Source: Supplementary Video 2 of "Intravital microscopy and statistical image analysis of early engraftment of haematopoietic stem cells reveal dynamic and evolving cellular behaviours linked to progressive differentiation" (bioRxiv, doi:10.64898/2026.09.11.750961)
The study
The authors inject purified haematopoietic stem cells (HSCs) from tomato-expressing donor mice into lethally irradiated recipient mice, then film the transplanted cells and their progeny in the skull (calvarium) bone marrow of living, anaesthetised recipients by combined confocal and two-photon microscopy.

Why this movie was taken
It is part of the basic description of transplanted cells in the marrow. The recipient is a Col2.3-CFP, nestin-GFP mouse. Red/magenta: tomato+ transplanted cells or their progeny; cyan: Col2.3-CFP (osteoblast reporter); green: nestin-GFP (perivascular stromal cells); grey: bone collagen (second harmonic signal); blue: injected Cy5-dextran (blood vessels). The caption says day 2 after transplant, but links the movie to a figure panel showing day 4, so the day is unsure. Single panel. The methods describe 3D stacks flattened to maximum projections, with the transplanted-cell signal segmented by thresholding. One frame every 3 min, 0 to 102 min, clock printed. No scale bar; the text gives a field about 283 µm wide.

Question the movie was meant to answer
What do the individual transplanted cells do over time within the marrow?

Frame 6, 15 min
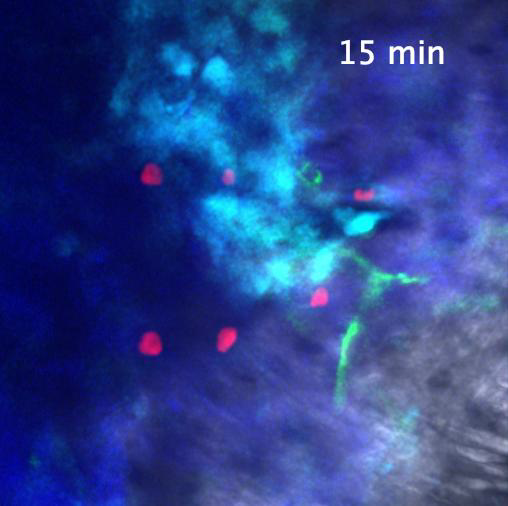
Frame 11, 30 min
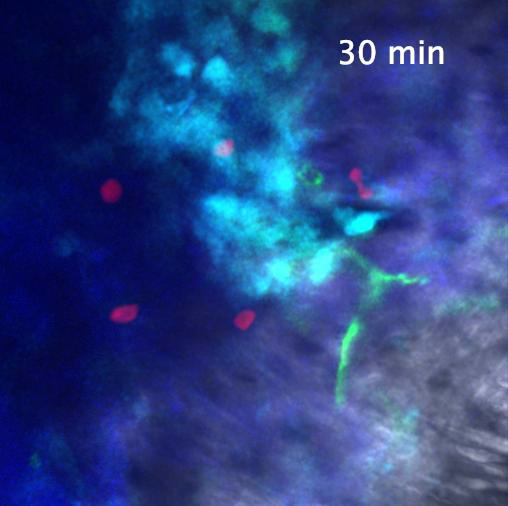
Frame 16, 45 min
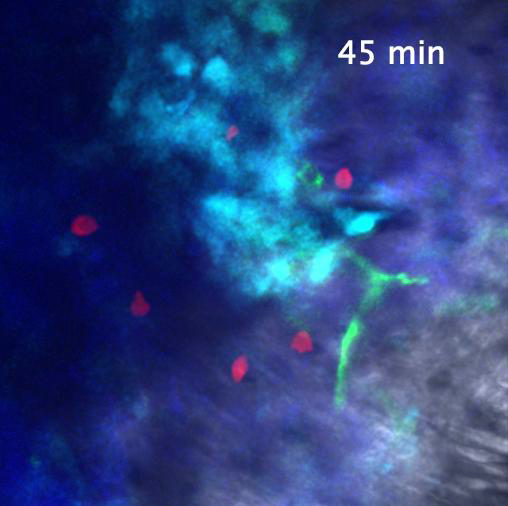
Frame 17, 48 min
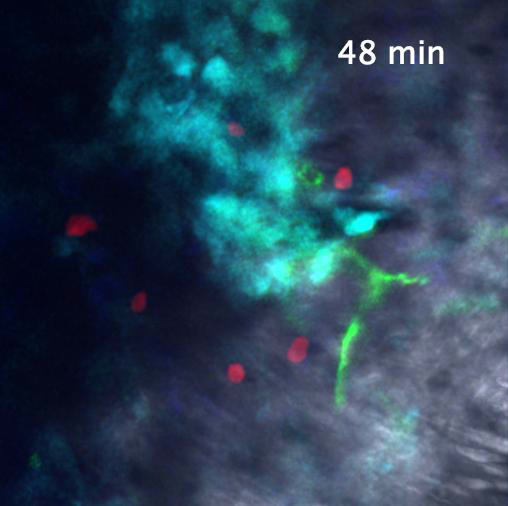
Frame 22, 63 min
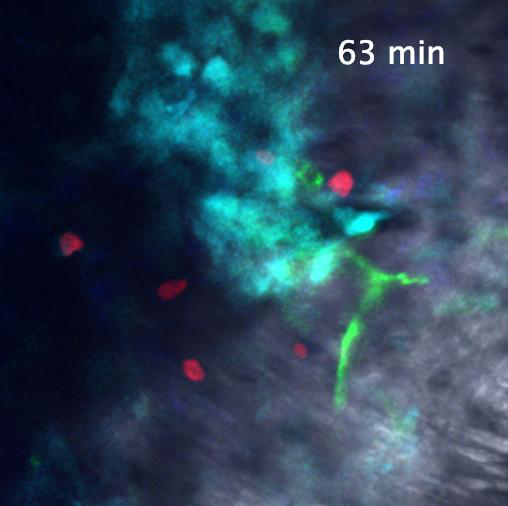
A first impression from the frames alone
A second tomato+ cell follows an earlier cell's curved route about 70 min later. Seen: from 12 to 45 min the formerly lobed cell climbs from the place where the pair later forms, bends away from the sheet, then hooks back toward it. From 84 to 102 min the upper ex-partner passes through nearly the same places in the same order, within about 4 µm by eye, including the bend and hook, though it does not go as far out on the bend. It is a different cell, because the first is still visible ahead of it, about 15 µm away at the end. It covers the route in about 18 min rather than 33. Established knowledge: amoeboid leukocytes often follow physical gaps, matrix or vessel walls. Inference: the marrow may hold fixed channels or adhesive tracks, so apparently random directions may be set by local architecture; a trail or chemokine from the leading cell is a more speculative option. The notes describe each path but not the reuse. Chance is possible with so few tracks.

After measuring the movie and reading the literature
One marrow cell briefly retraces another's path
In one film of a mouse's skull marrow, one transplanted cell or its progeny moved for 18 minutes along a bent route that another had taken about 70 minutes earlier, but this was the only such pair in the film, the other films show no general habit of it, and chance or a difference in depth cannot be ruled out.

The test that matters most could not be run: the film is a flattened stack, so nobody can tell from it whether the two cells used the same space or passed at different depths. Nor can it show a cause.

What is seen is real in projection. From 84 to 102 min the upper cell of a pair that had just separated stays within 2.5 µm (mean 1.24 µm) of the path taken earlier by the cell the authors call C2, over 33 µm, in the same order. C2 is present in every frame, 43 and later 15 µm ahead, so these are two cells. Static structures shift by no more than 0.1 pixel.

The overlap is tighter than first reported, but the follower is not faster. It climbs 69-72 min behind the leader, and the lag shrinks to 54 min only because C2 lingered at the hook, which the follower cut short.

The counts speak against a general rule. In this movie 1 of 44 ordered track pairs shows it. Swinging the follower's track around its start matches as well in 2% of directions; rotated pieces of other tracks do so in 6% of draws, or about 1% when they travel as far. But the event was picked after the fact, and across all movies only 1 of 11 comparable encounters follows this closely by rank. Video 4's seven average 0.42 and Video 1's three 0.52, near chance; 4 of 11 stay within 3 µm on average, so closeness alone is not rare. One such hit among eleven has about a one-in-five chance (inference). No labelled vessel, stromal process or collagen line follows the route, and the follower is dimmer than C2 at five of seven matched points, agreeing only at the end.

The source paper's Figure 2B already draws both tracks running together here, then shows them parting after the film ends. I found no comment on it in the text searched. That figure's clock seems inconsistent with the movie's: its "135 min" panel matches about 87 min here (inference).

Cells sharing a scaffold are well known: the nearest paper I opened describes the lymph-node stroma as a road system for T cells. What is left as new is one projected instance in irradiated marrow. I put coincidence, including different depths, at about 53%, shared architecture at 40%, and a trail from the leader at 5%. The authors' 3D coordinates of 282 cells could settle whether path reuse exceeds that of rotated or shifted tracks.

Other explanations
1. Shared static architecture (gap, vessel wall, stromal strand), about 40%. For: the close match in order and shape, similar climbing speed, known scaffold guidance in lymph node. Against: 1 of 11 entries only; no visible guide; the cells later part. Untested: no marker for thin stroma or matrix, no 3D positions.
2. Different depth, same xy, about 10%, counted within the 53% for coincidence. For: maximum projection (Methods); unequal brightness at five of seven matched points. Against: equal brightness at the last two.
3. Trail, chemokine or opened path left by the leader, about 5%. For: same order and direction. Against: follower climbs no faster, lag is 54-72 min, and nothing separates it from static architecture. Untested.
4. Drift, frozen frames, or confusion of U with C2, about 2%: not supported. Which of the touching pair became U is uncertain (authors say C1; U's low brightness could suit the newcomer), but either way it is not C2.

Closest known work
Nearest opened: PMC3438460 (review): the lymph-node reticular network is a "road system" guiding T cells, citing Bajenoff 2006. Same: a fixed scaffold shared by cells. Differs: lymph node, lymphocytes, visible stroma.
PMC12140350 (opened): pioneer neutrophils forge a path and trailing cells move faster. Differs: engineered channels; our follower is not faster in the climb.
PMC8257581 (abstract only): migration guided by long-lived spatial memory; differs: the cell's own effect on its surroundings.
PMC9346000, PMC4649139 (opened in part): live marrow imaging of HSCs and progenitors; passages found do not analyse path reuse.
PMC6446728 (opened in part): leukaemia cells in marrow; no path reuse in passages found.
Left as new: one measured instance, in two dimensions, in irradiated calvarial marrow.

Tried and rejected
Drift, frozen frames and the display change at frame 17: do not explain the overlap.
A faster follower: rejected; the difference is the leader's pause.
A second reuse here, cell C8 over C5's entry path at 72-84 min: 1.1, 0.8, 1.9, 1.7, then 3.2 µm, but only 7.7 µm net, rank 0.18, so uninformative.
General reuse in other movies: not found.
A visible guide: none in median blue or green images; thin or unlabelled structures could be missed.
Video 4's first tracking was swamped by nestin signal; a restricted one replaced it.
Not tested: whether the cell reappearing near C7's old position in frames 33-35 is C7 itself.

